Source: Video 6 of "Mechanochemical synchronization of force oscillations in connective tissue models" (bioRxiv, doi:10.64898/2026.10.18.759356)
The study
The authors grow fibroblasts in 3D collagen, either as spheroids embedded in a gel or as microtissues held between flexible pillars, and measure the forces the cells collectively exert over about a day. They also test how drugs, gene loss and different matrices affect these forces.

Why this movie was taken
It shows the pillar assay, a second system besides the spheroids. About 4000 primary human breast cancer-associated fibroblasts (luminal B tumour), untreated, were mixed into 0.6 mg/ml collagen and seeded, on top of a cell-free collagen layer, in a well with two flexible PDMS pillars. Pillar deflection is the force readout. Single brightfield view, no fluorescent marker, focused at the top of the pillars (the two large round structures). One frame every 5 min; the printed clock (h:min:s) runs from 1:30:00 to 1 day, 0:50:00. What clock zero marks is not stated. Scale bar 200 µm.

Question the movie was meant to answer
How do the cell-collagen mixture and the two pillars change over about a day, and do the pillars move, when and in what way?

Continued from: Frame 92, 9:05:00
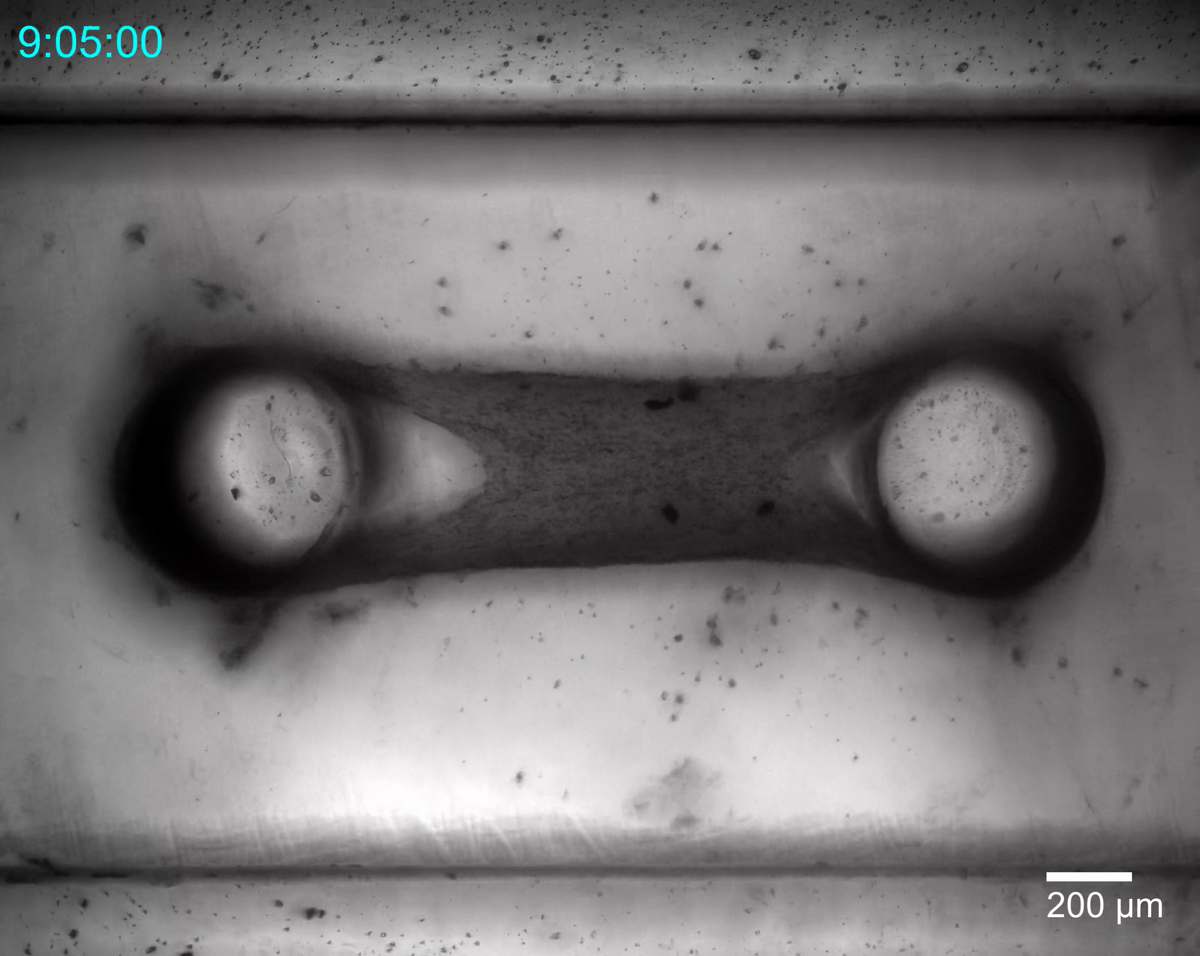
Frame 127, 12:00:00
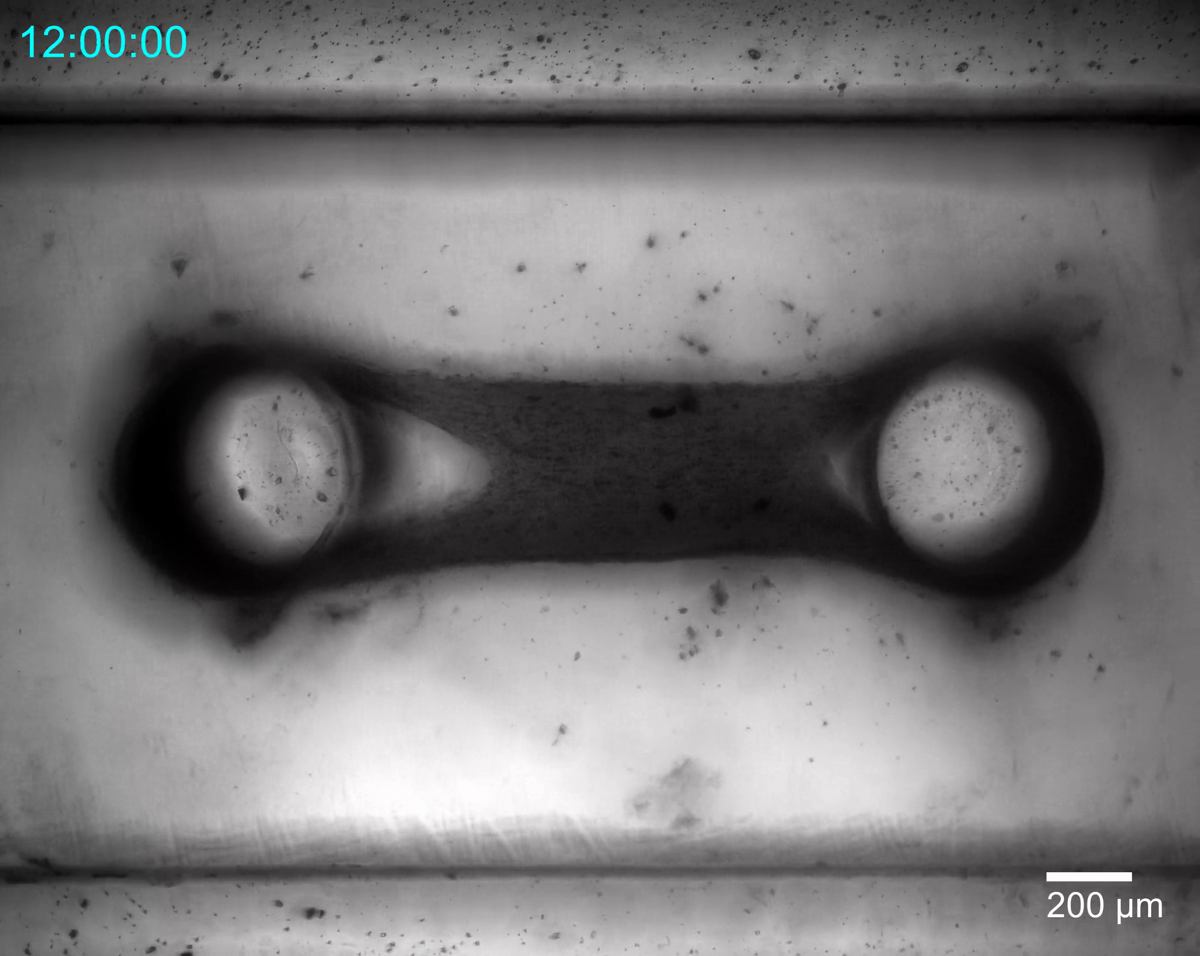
The fibroblast band seems to be approaching a mechanical balance: its tension still rises, but more slowly. The left pillar's top bends about another 16 µm inward, roughly half the earlier hourly rate, and its partner about 14 µm. Mid-span width falls gradually by only about 5%, and embedded debris converges slightly. The cells' pull is probably now nearly matched by the pillars' resistance and by increasingly dense collagen, although the frames cannot separate these limits from slower growth of the cells' own contractility.

The left gap's tip moves inward only as far as the pillar top does, so the tissue no longer shortens faster than the pillar follows. The band darkens further, consistent with continued packing or thickening.

Outside the band, collagen is still being reeled in. Outlying cells above, below and beyond the ends move inward, many by 70 to 110 µm, and those below gather into tighter clusters. Their coordinated convergence favours matrix transport over individual migration. The clump below the left pillar also retracts by about 50 µm.

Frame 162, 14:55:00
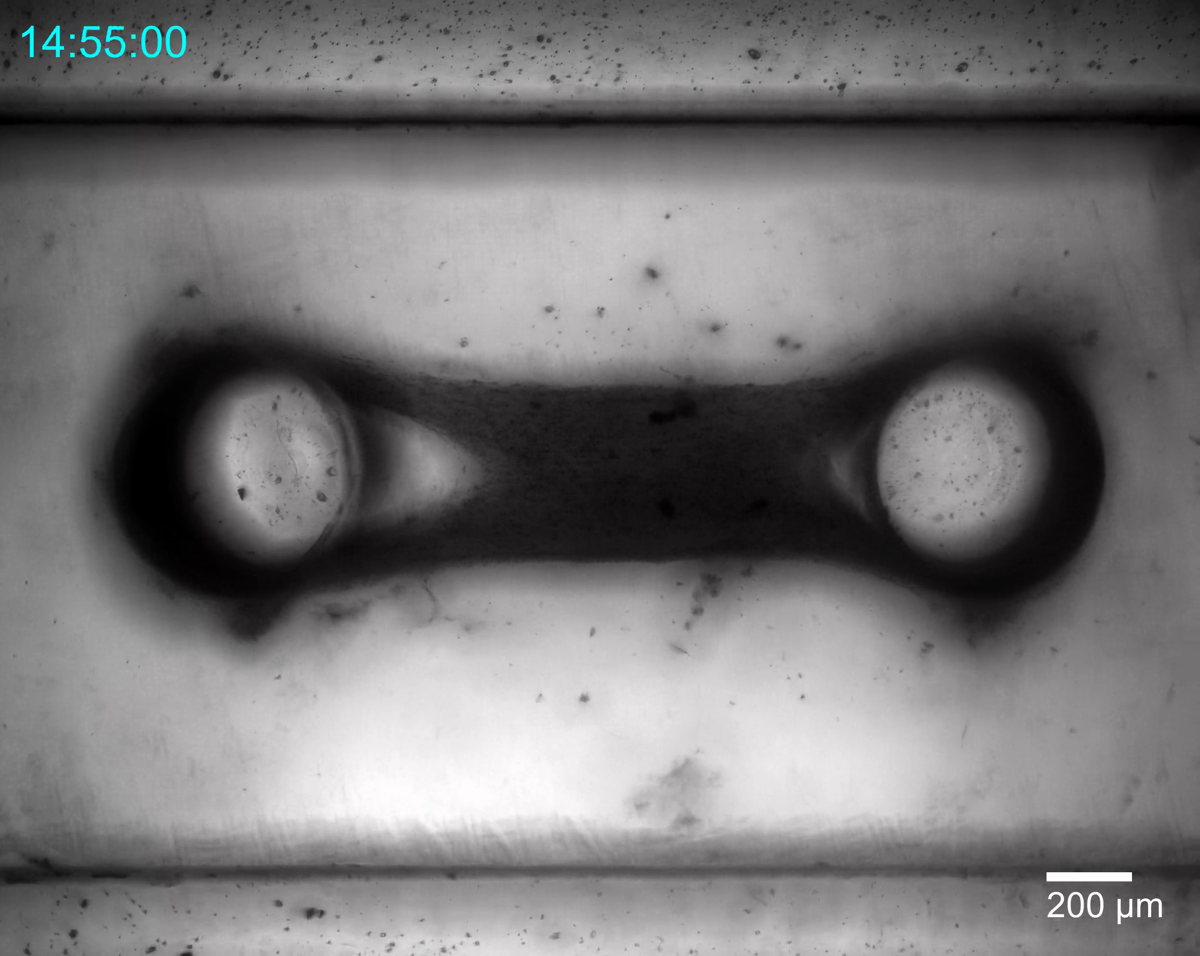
The tissue's net force on the pillars has now levelled off. Marks on both pillar tops stay within a few micrometres for almost three hours, against about 15 µm of inward movement at each in the previous interval. This supports the approach to mechanical balance. The fibroblasts have not relaxed: elastic pillars should spring back if tension fell, so sustained actomyosin pull is probably matching pillar resistance. The balance is not perfectly still. At 13:30 both tops slip about 2 to 3 µm outward together and recover within half an hour, and they then creep inward to their furthest point so far at about 14:15 before easing again. Opposite, simultaneous movements of the two pillars point to small changes in the tissue's tension rather than drift of the view.

Mid-span width shrinks by only about 2%, yet the band keeps darkening, so cells and collagen are probably still packing or thickening in depth. The left gap's tip closes slowly by about 20 µm with the pillar still, so the tissue begins to fill this gap without adding axial pull.

Outlying cells still converge from both sides, many by 40 to 85 µm, and some just above the upper margin reach its rim. This surrounding collagen is probably too slack, and pulled too nearly sideways, to add measurable load along the pillar axis.

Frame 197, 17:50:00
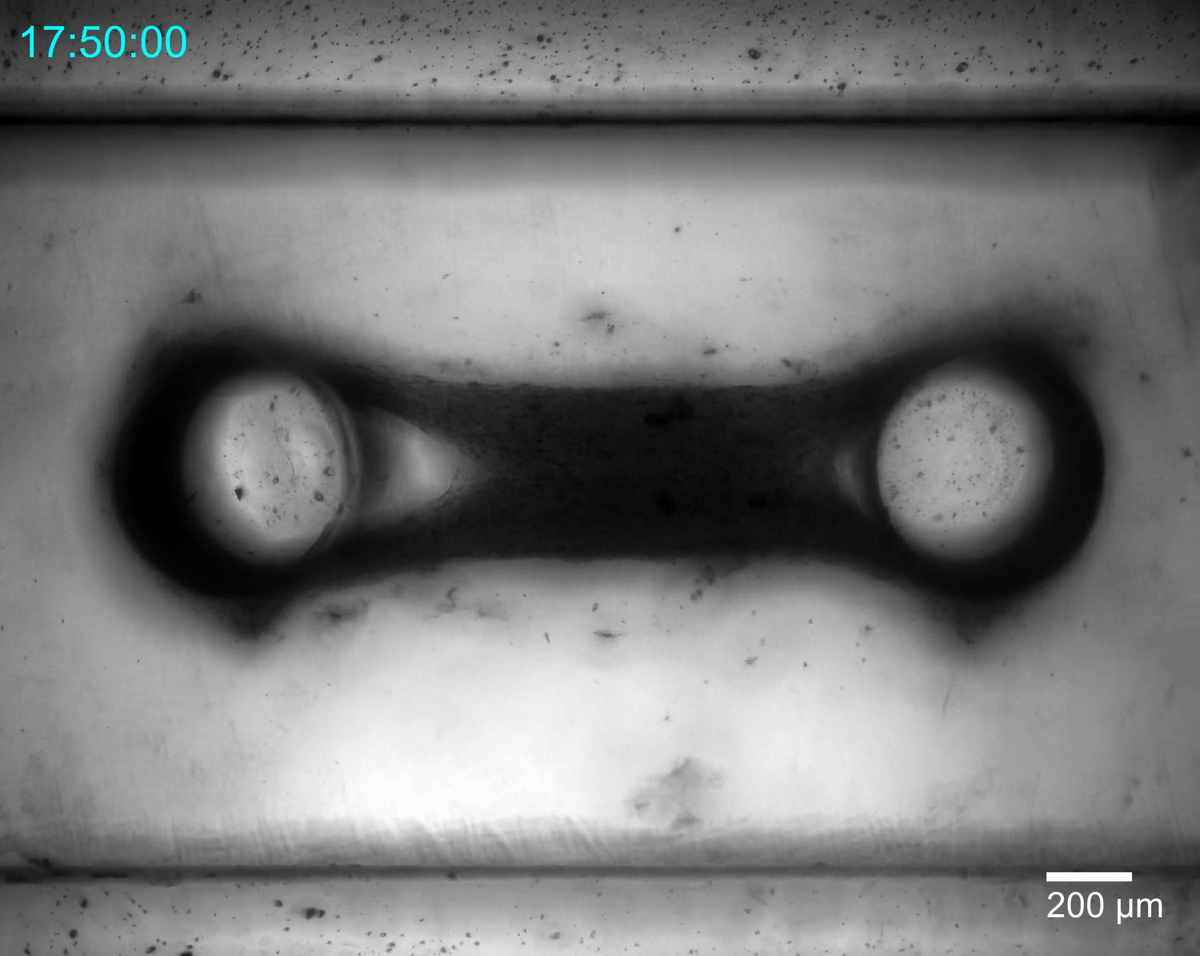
The fibroblasts' collective pull briefly fails and recovers. At 15:20, within one five-minute step, both pillar tops spring outward together, the left by about 12 µm and the right by about 9 µm, roughly a tenth of their bend. They return almost fully in 20 to 25 minutes. The left part of the band shifts outward by a few micrometres while its middle stays put, so the tissue lengthens as the pillars pull it out. Return to the old position argues against a tear; a synchronised drop in actomyosin tension across many cells, followed by renewed contraction, is more likely, although nothing here reports myosin or calcium. What triggers it is not visible.

After this pulse the plateau slowly sags: by 17:50 the left top has drifted about 7 µm outward and the right about 5 µm, so net tension eases slightly while most of the bend persists.

The mid-span narrows by only 2 to 3% and the embedded debris barely moves, but the gap beside the left pillar closes from its tip by roughly another 30 µm, and the smaller one at the right pillar shrinks too. Closure while the pillars ease outward suggests local compaction and matrix remodelling rather than stronger axial contraction.

Outlying cells still converge, and the trailing clusters below draw up to the lower rim. One cell above the band elongates and also travels over 100 µm along the axis, while its neighbour shifts the opposite way. Matrix transport alone no longer explains every path; some cells are probably crawling.

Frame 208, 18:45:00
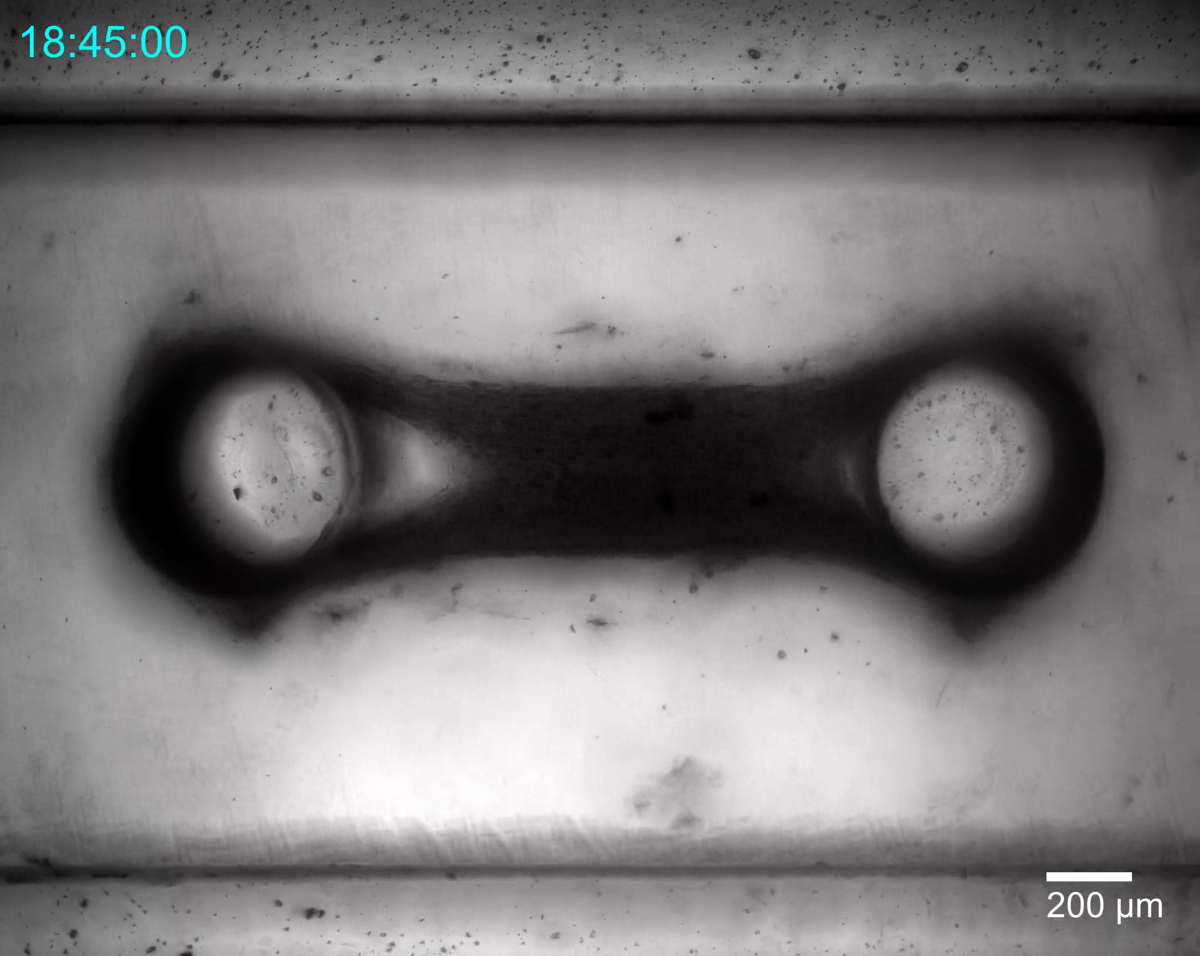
The tissue keeps most of its force but continues to ease slowly: the left pillar's top drifts another 3 to 4 µm outward and the right 1 to 2 µm, mostly before 18:20, with no sudden release. The mid-span narrows by no more than 1 to 2%, and the embedded debris does not move. Actomyosin pull probably still balances nearly all of the pillars' elastic resistance, a little below its earlier peak. The small gap at the right pillar dims further, consistent with tissue slowly filling in there, while the left gap barely changes.

The activity is now among the outlying cells. One just above the band thins into a long spindle nearly parallel to the axis, probably following collagen fibres aligned by the tissue's tension. Below the band, two cells move along the axis in opposite directions, each by roughly 70 µm, and both become rounder. Uniform matrix transport cannot produce opposed paths, which strengthens the case for crawling. The rounding could be retraction of protrusions or preparation for division; no division is seen.

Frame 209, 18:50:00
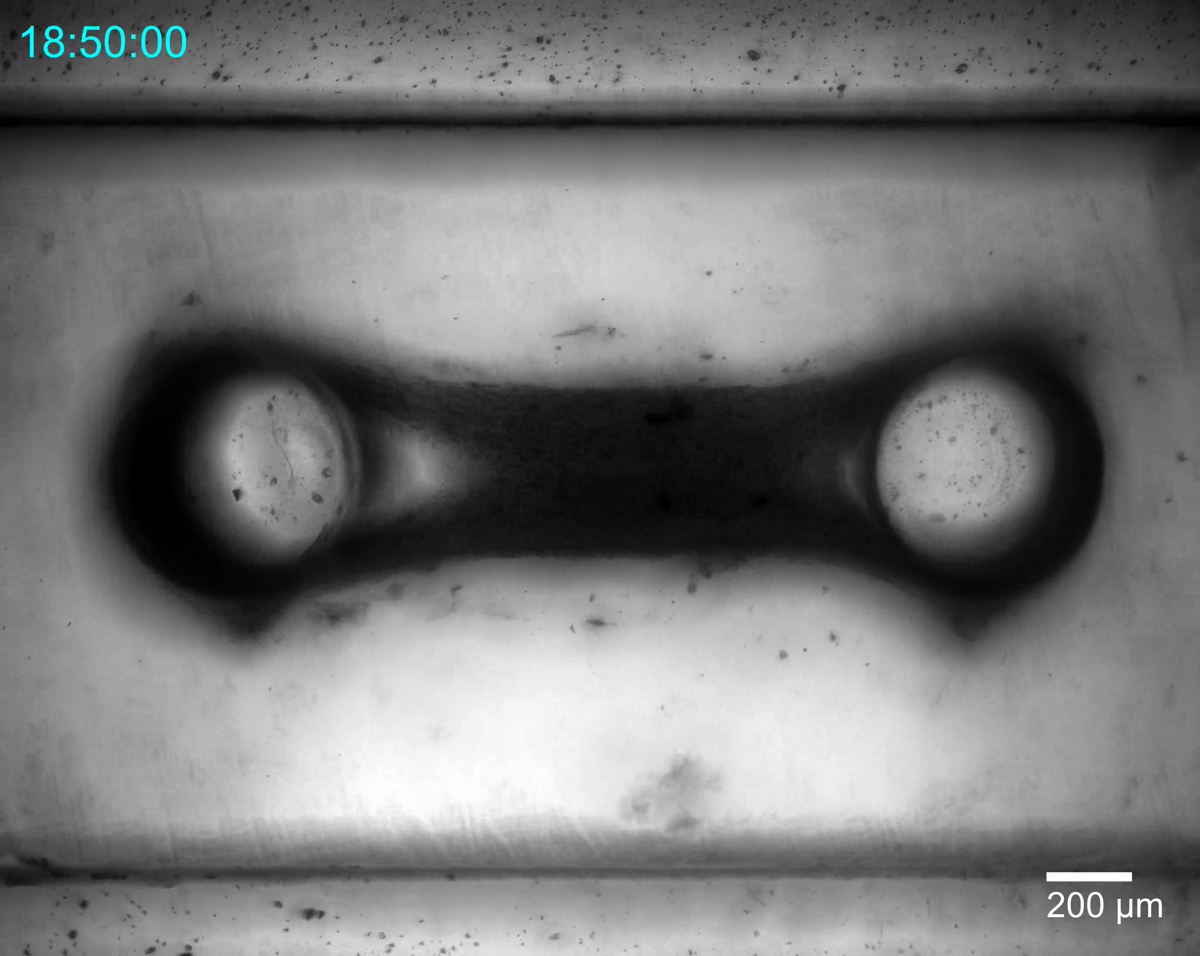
The fibroblasts keep the same grip on the pillars, with no mechanical event in these five minutes. Marks on both pillar tops move along the axis by only about 1 µm, the mid-span width and embedded debris are unchanged, and identifiable outlying cells barely move. A loss of actomyosin tension should let the elastic pillars spring outward, and a tear should make cells and debris recoil together, as when the side flap failed. Neither is seen.

The left pillar's bright area narrows, its gap dims, the band's outer margin and nearby clump soften, and the well walls shift by about 2 to 3 µm along with the pillars and tissue. A small shift of stage and focus explains these changes together better than sudden tissue growth or filling. The earlier dimming of the right gap is therefore weaker evidence for filling than I suggested.

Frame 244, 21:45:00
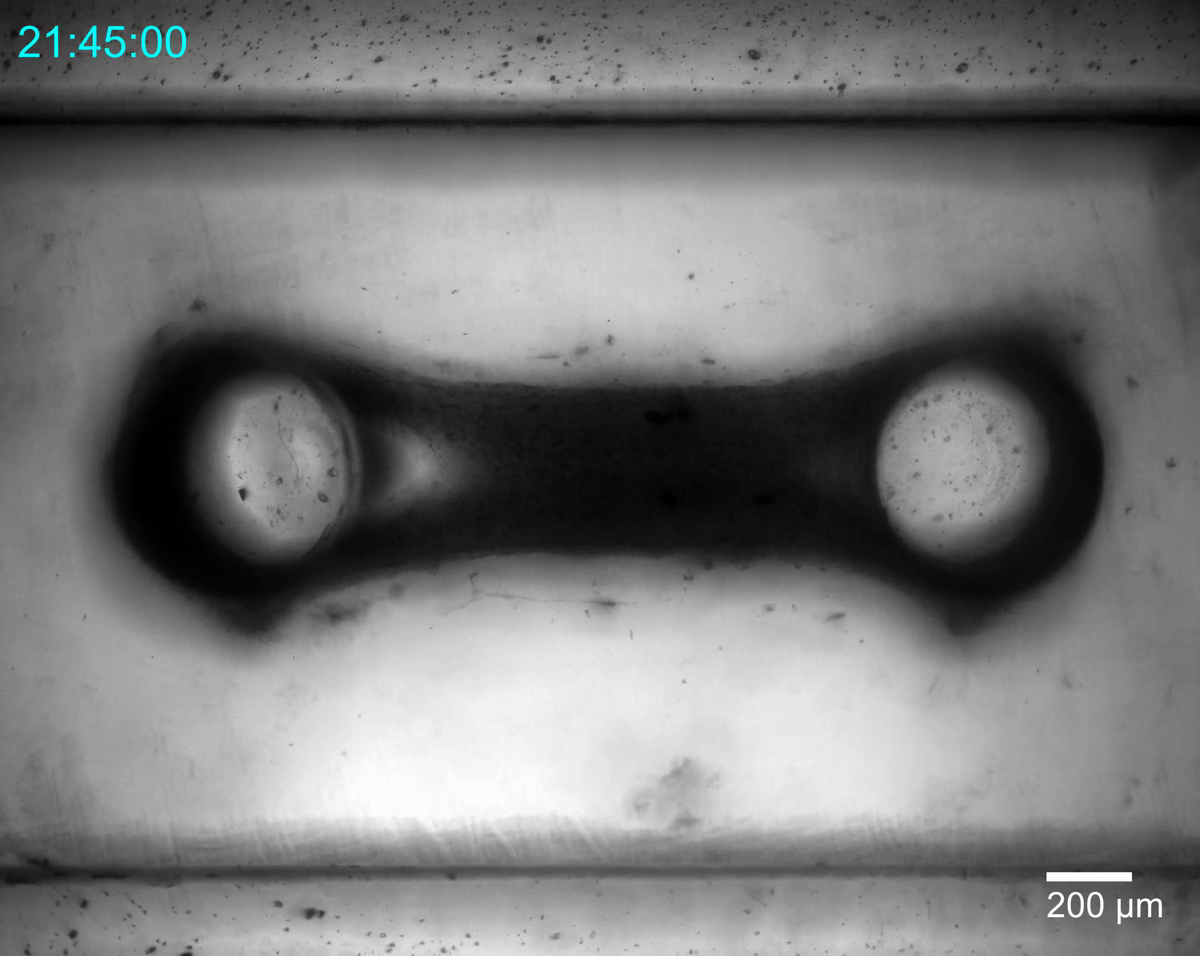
The tissue's tension now swings rather than holding steady. Between 18:50 and 19:05 both pillar tops move inward together, the left by about 13 µm and the right by about 9 µm, then spring back outward by 15 and 10 µm by 19:25, ending slightly below where they began. The walls stay put during the swing, so the band itself pulled harder and then let go. It follows directly on the disturbance of the view at 18:50, so a change in the culture's conditions may have provoked it.

From about 19:40 the fibroblasts rebuild their pull: over two hours the left top creeps about 15 µm inward and the right about 12 µm, regaining roughly their earlier peak. Small joint slips interrupt the rise, the clearest about 5 µm on the left at 21:10, regained within ten minutes. Sudden loss and slower recovery suggest cells that relax and contract again together. The mid-span narrows only 1 to 2%, while the right gap fades until it is barely detectable. A loss sustained over hours makes genuine filling or zipping more likely there, though focus may contribute.

Below the band, the two cells on opposed paths meet near 20:00 and separate by 20:45, apparently passing each other; one then elongates. That favours crawling over division. A nearby spindle cell becomes linked to a neighbour by a thin strand about 250 µm long, probably a cell process or a collagen bundle straightened by their traction. These outliers still drift toward the rim, so matrix transport continues alongside crawling.

